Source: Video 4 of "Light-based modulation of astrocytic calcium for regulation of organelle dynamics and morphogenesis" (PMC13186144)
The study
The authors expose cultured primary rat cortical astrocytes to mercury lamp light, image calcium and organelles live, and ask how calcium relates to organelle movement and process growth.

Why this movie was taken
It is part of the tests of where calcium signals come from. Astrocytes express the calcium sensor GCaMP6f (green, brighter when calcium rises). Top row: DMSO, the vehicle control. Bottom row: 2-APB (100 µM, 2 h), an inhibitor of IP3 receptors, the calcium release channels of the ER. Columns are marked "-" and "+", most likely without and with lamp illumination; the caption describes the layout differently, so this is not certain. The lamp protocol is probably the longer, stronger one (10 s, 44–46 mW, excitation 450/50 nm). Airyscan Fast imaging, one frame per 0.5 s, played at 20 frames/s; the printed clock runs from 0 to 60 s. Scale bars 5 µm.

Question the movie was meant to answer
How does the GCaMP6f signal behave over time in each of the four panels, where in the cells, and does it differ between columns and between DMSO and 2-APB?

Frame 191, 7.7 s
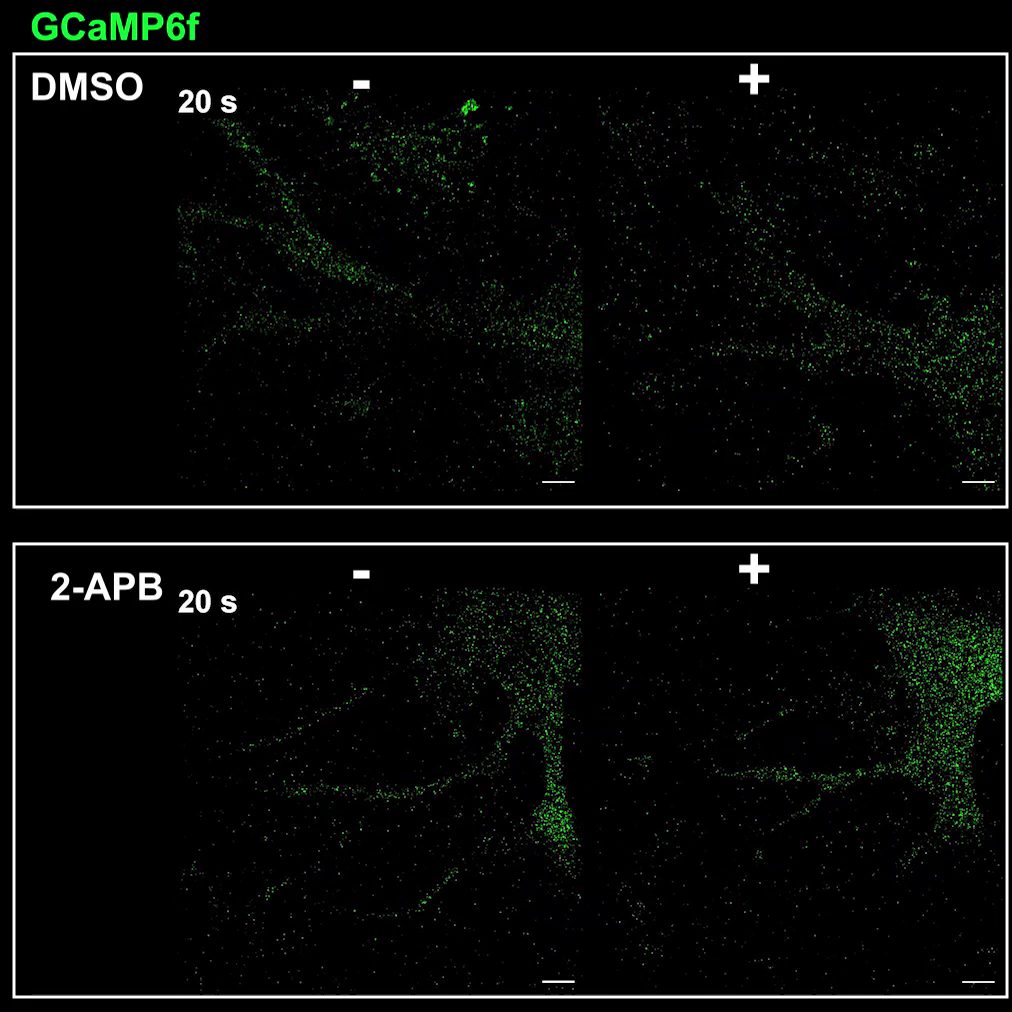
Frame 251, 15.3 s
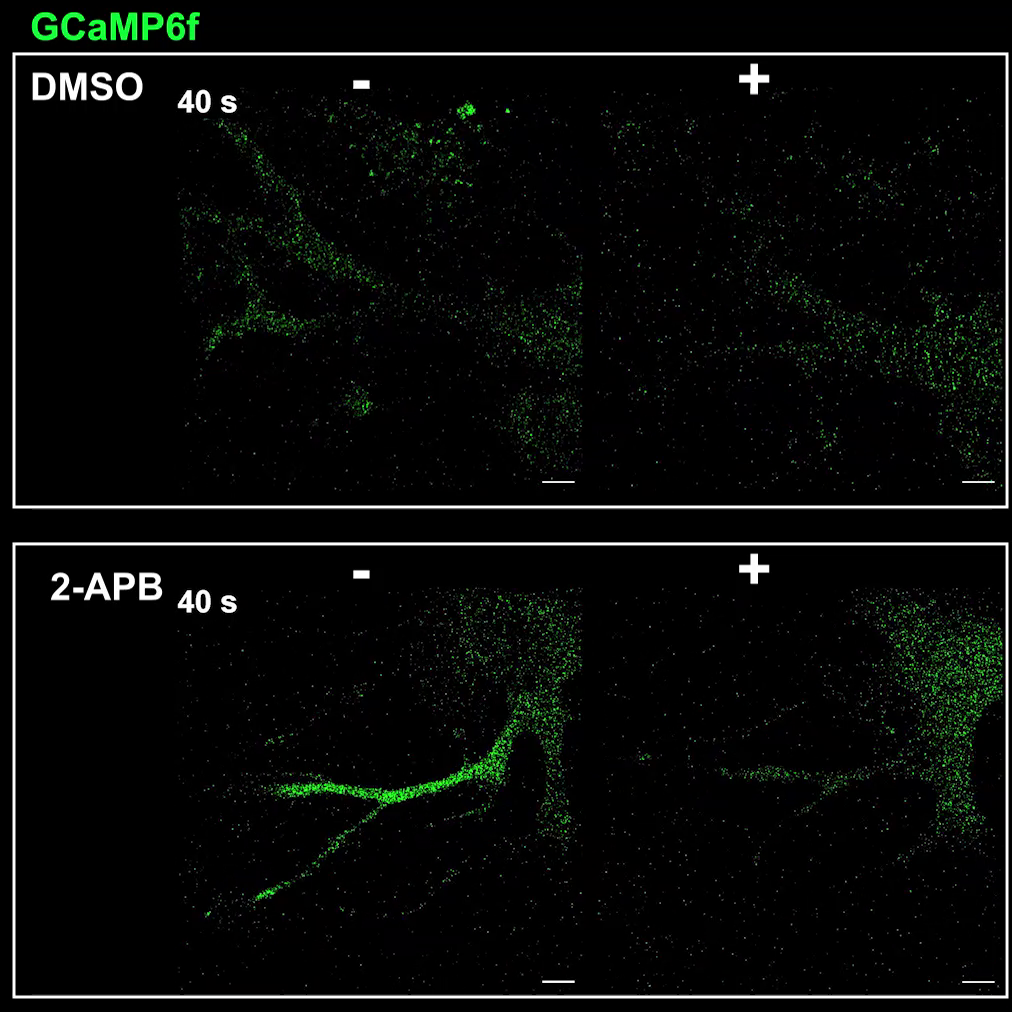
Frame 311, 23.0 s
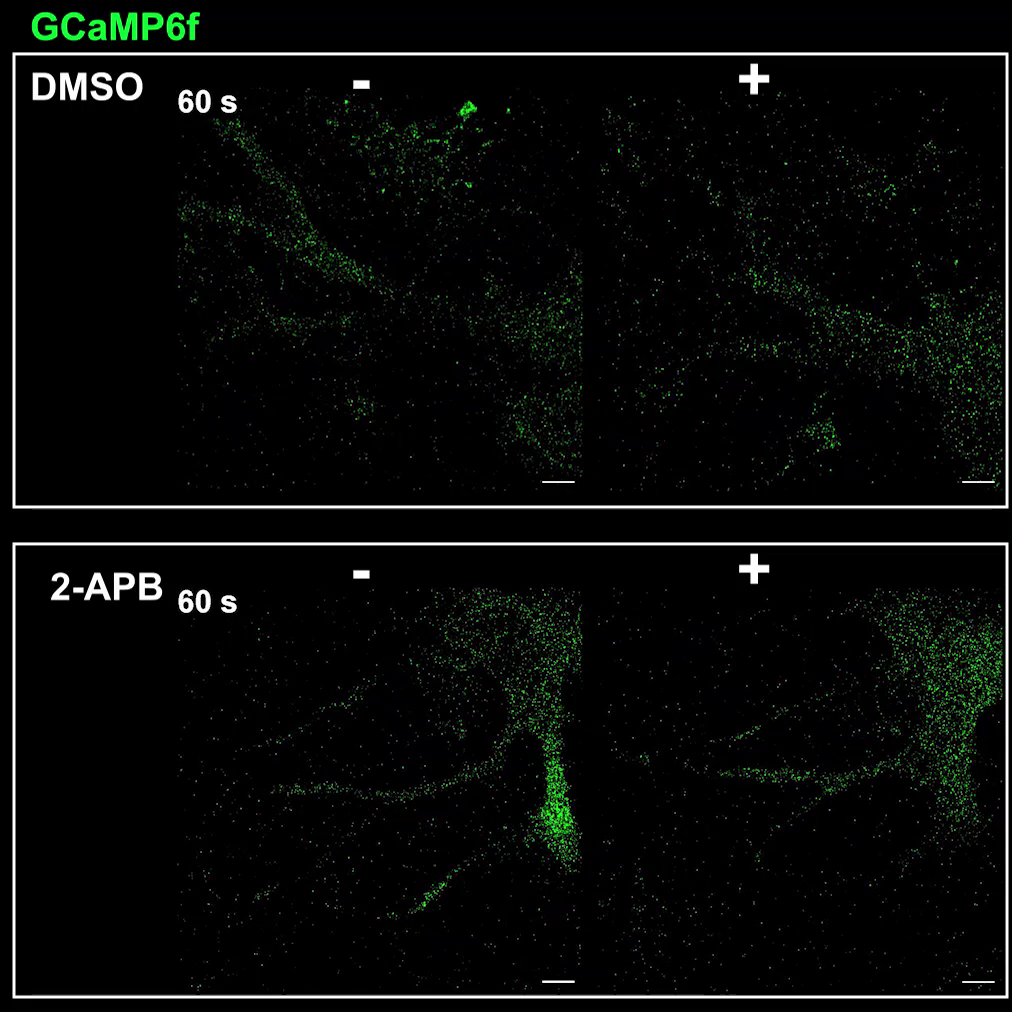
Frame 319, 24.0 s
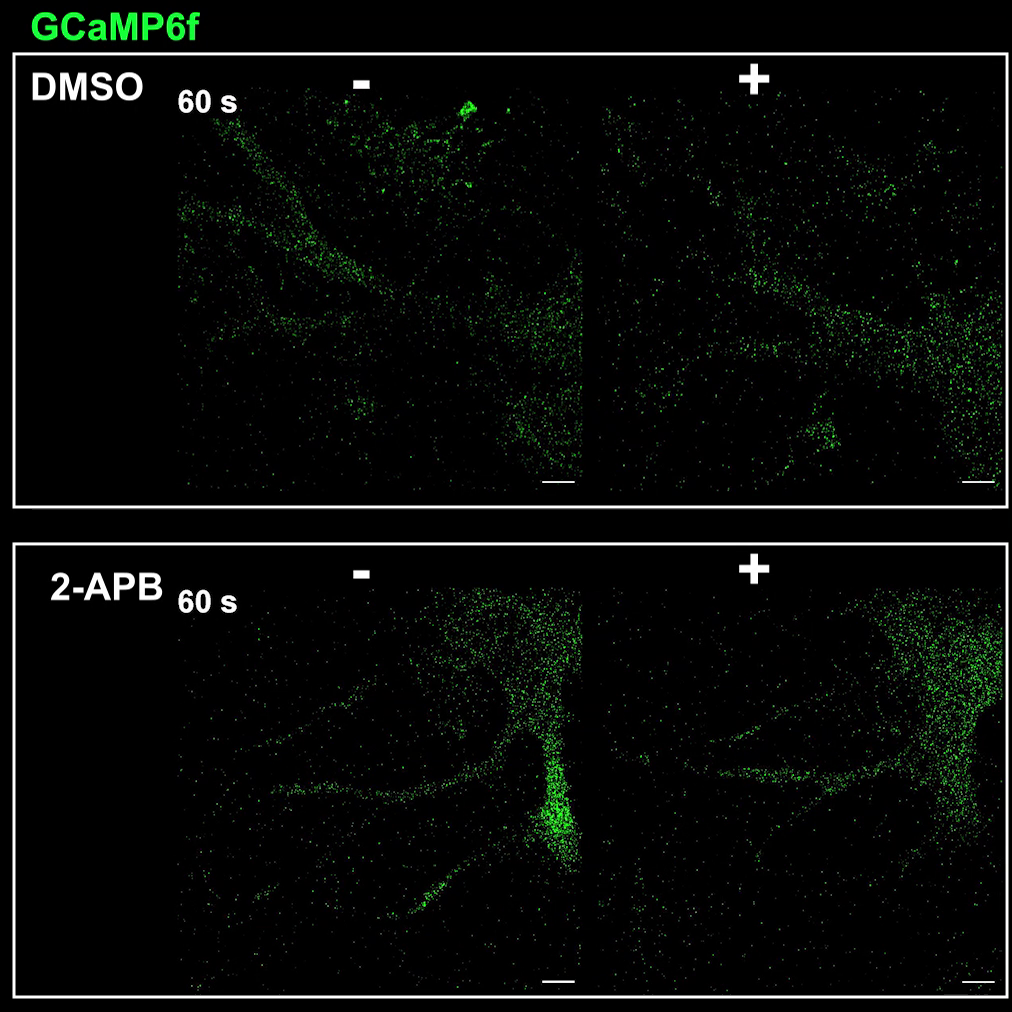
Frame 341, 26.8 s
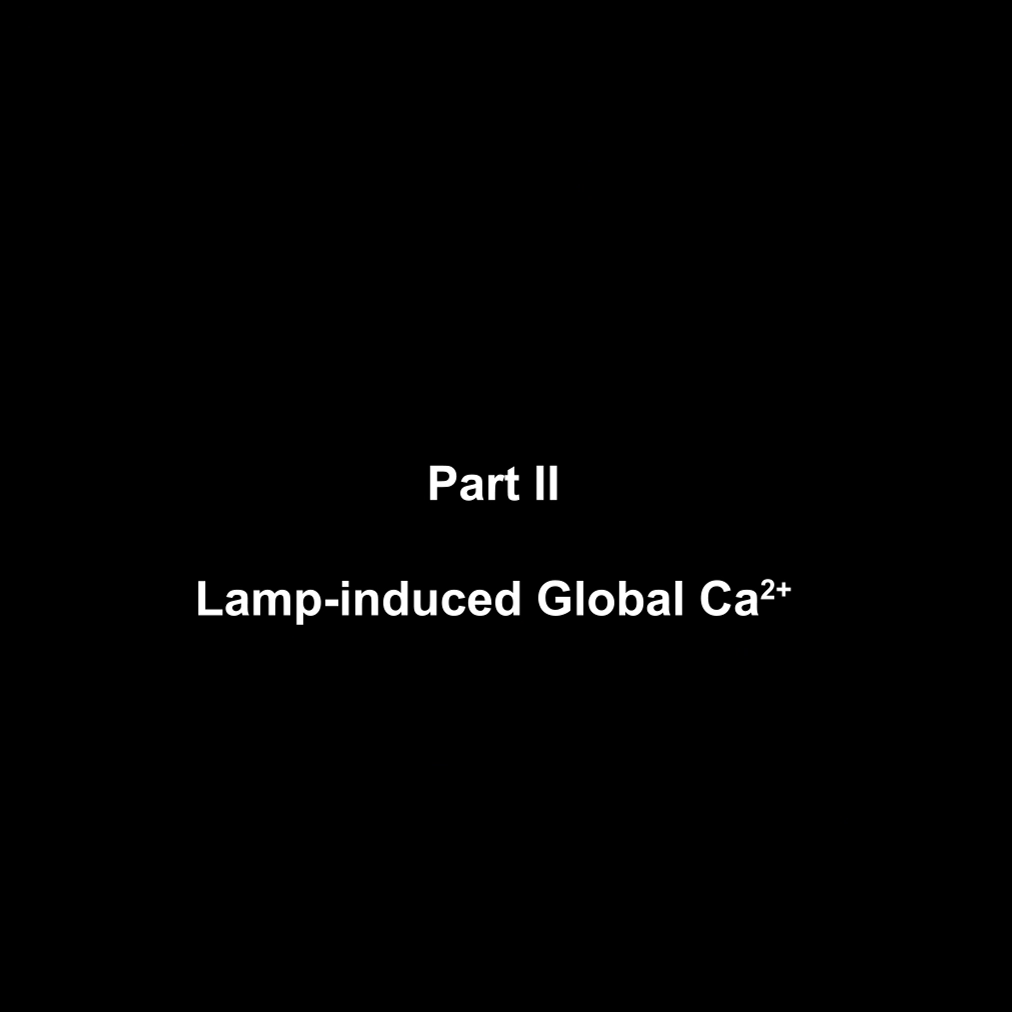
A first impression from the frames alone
The largest resting event stops at the soma junction for several seconds, though a somatic surge is possible in the lamp recording. The notes and frames show the long process intensely bright from clock 30 to 40 s right up to its junction with the soma, while the soma stays near baseline. With lamp, the soma of the matching cell surges at 25 and 42 s after much weaker process signals. Inference: the boundary is not only dilution into a larger volume, since weak process signals precede full somatic surges later. The soma may be below its release threshold at rest and brought closer by the lamp, for example by raised IP3 or by oxidised, sensitised receptors. The lamp would then act on the gain of propagation as much as on initiation.

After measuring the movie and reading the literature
Resting calcium flare stops at cell body
In one unstimulated cultured astrocyte a strong calcium rise filled a whole process for about 12 s but died out within micrometres of the cell body, and the cell body's later surges after lamp light did not come in through that process, so light was not shown to open that route.

Tests that came out against the lamp-gain idea come first. In Video 2, the main Global-lamp movie, process events were followed by a somatic rise in 4 of 71 cases, just what chance gives (4.3). In the cell the finding rests on, the named process fired again under lamp and again died before the soma. After 2-APB a soma rose 2.3-fold under lamp with almost no change in the process measured. The decisive test, matching event sizes before and after lamp with the whole soma in view, cannot be made on these cropped movies.

What is seen is the resting stop. At clock 30-42 s the long process of a resting, most likely untreated, astrocyte rises about sevenfold along its shaft, while the perinuclear soma stays at 1.07 times baseline. Between them the signal falls from about 5x to 1.1x over some 10 um, as a graded leak. Saturation, repeated frames or a blind soma do not explain it. The soma does open the recording at 1.85x and falling, so it may have risen shortly before, or bleached. Sparing of the soma is usual here: 36 of 36 measured resting process events in Videos 1, 2, 4 and 5, about five cells, had no somatic follow-up, though some were weak.

The lamp surges at 26 and 43 s are real. The first is seen first at the top of the soma near the crop edge and sweeps outward, so its origin is somatic or out of frame. It says nothing about why the process failed earlier, and the argument against simple dilution falls away.

What remains for gain is a sequence in the Video 4 lamp panels: 16 of 36 process onsets precede a somatic onset within 4 s, against 9.8 by chance (p = 0.004), but not in a 2 s window (p = 0.17), in probably two cells. IP3, oxidation and threshold are untested.

The paper already reports confined resting events and lamp-evoked cell-wide events that follow multifocal spikes rather than propagation, and plots soma frequency. Figs. 3, S1, S2, S3 and S5 add no junction measurement. Process events that fail to activate the cell body are published (PMC11089000), as is a spatial threshold for the somatic surge (PMC11649242). This is a clear but ordinary example of known confinement.

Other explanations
1. Lamp makes the soma initiate on its own, with no change in coupling from processes (about 0.55 as main cause of the surges). For: surge 1 starts at the soma's top edge with necks near baseline; Video 2 somatic rises are not tied to process events; after 2-APB, under lamp, the soma still rose 2.3x at 14 s with the process box at most 1.4x (seen); authors say global events are not spontaneous propagation of local ones. Against: above-chance sequence in Video 4.
2. Lamp raises gain of propagation (reader; about 0.12). For: Video 4 sequence statistics only. Against: Video 2 null result, the named process failed again under lamp, 2-APB cell rose without a process event.
3. Pure dilution, no threshold, enough to explain the resting stop (about 0.35). For: graded decay at the widening. Against: nothing measured. The reader's reason for rejecting it fails, because the surge was not fed by this process.
4. Entry from an unseen process or off-frame soma (about 0.4 for surge 1, overlaps with 1). For: first signal lies at the crop edge. Not resolvable.
5. Display, focus or saturation artefact (below 0.03): checks.

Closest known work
Nearest: PMC11089000 (opened in passages): some astrocyte events start in distal processes, decay and fail to activate the cell body, 'a thresholding of centripetal propagation', gated by arousal. Same: stalled process events. Differs: hippocampus in vivo, noradrenaline. PMC11649242 (opened in passages): local activity reaches the soma only above about 23% of the arbor; needs IP3R2; outward spread after the soma fires. Same: local versus somatic surge. Differs: in vivo sensory stimulation. PMC7068654 (not opened, abstract opening): resting calcium predicts the scale of astroglial calcium rises. Source PMC13186144 (opened). Left as new: only a line profile of the failure at the junction in one cultured astrocyte.

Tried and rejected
Saturation, repeated frames and an insensitive soma as causes of the stop: rejected. A sharp wall: rejected, decay is graded. Long process as trigger of surge 1: rejected. Lamp gain as a general effect: not supported in Video 2. A first sequence test shifted each process separately; repeated with one shift per cell and other windows, significance depends on the window. Runs that ended early with memory or file errors were redone. IP3R knockout panels were not measured.

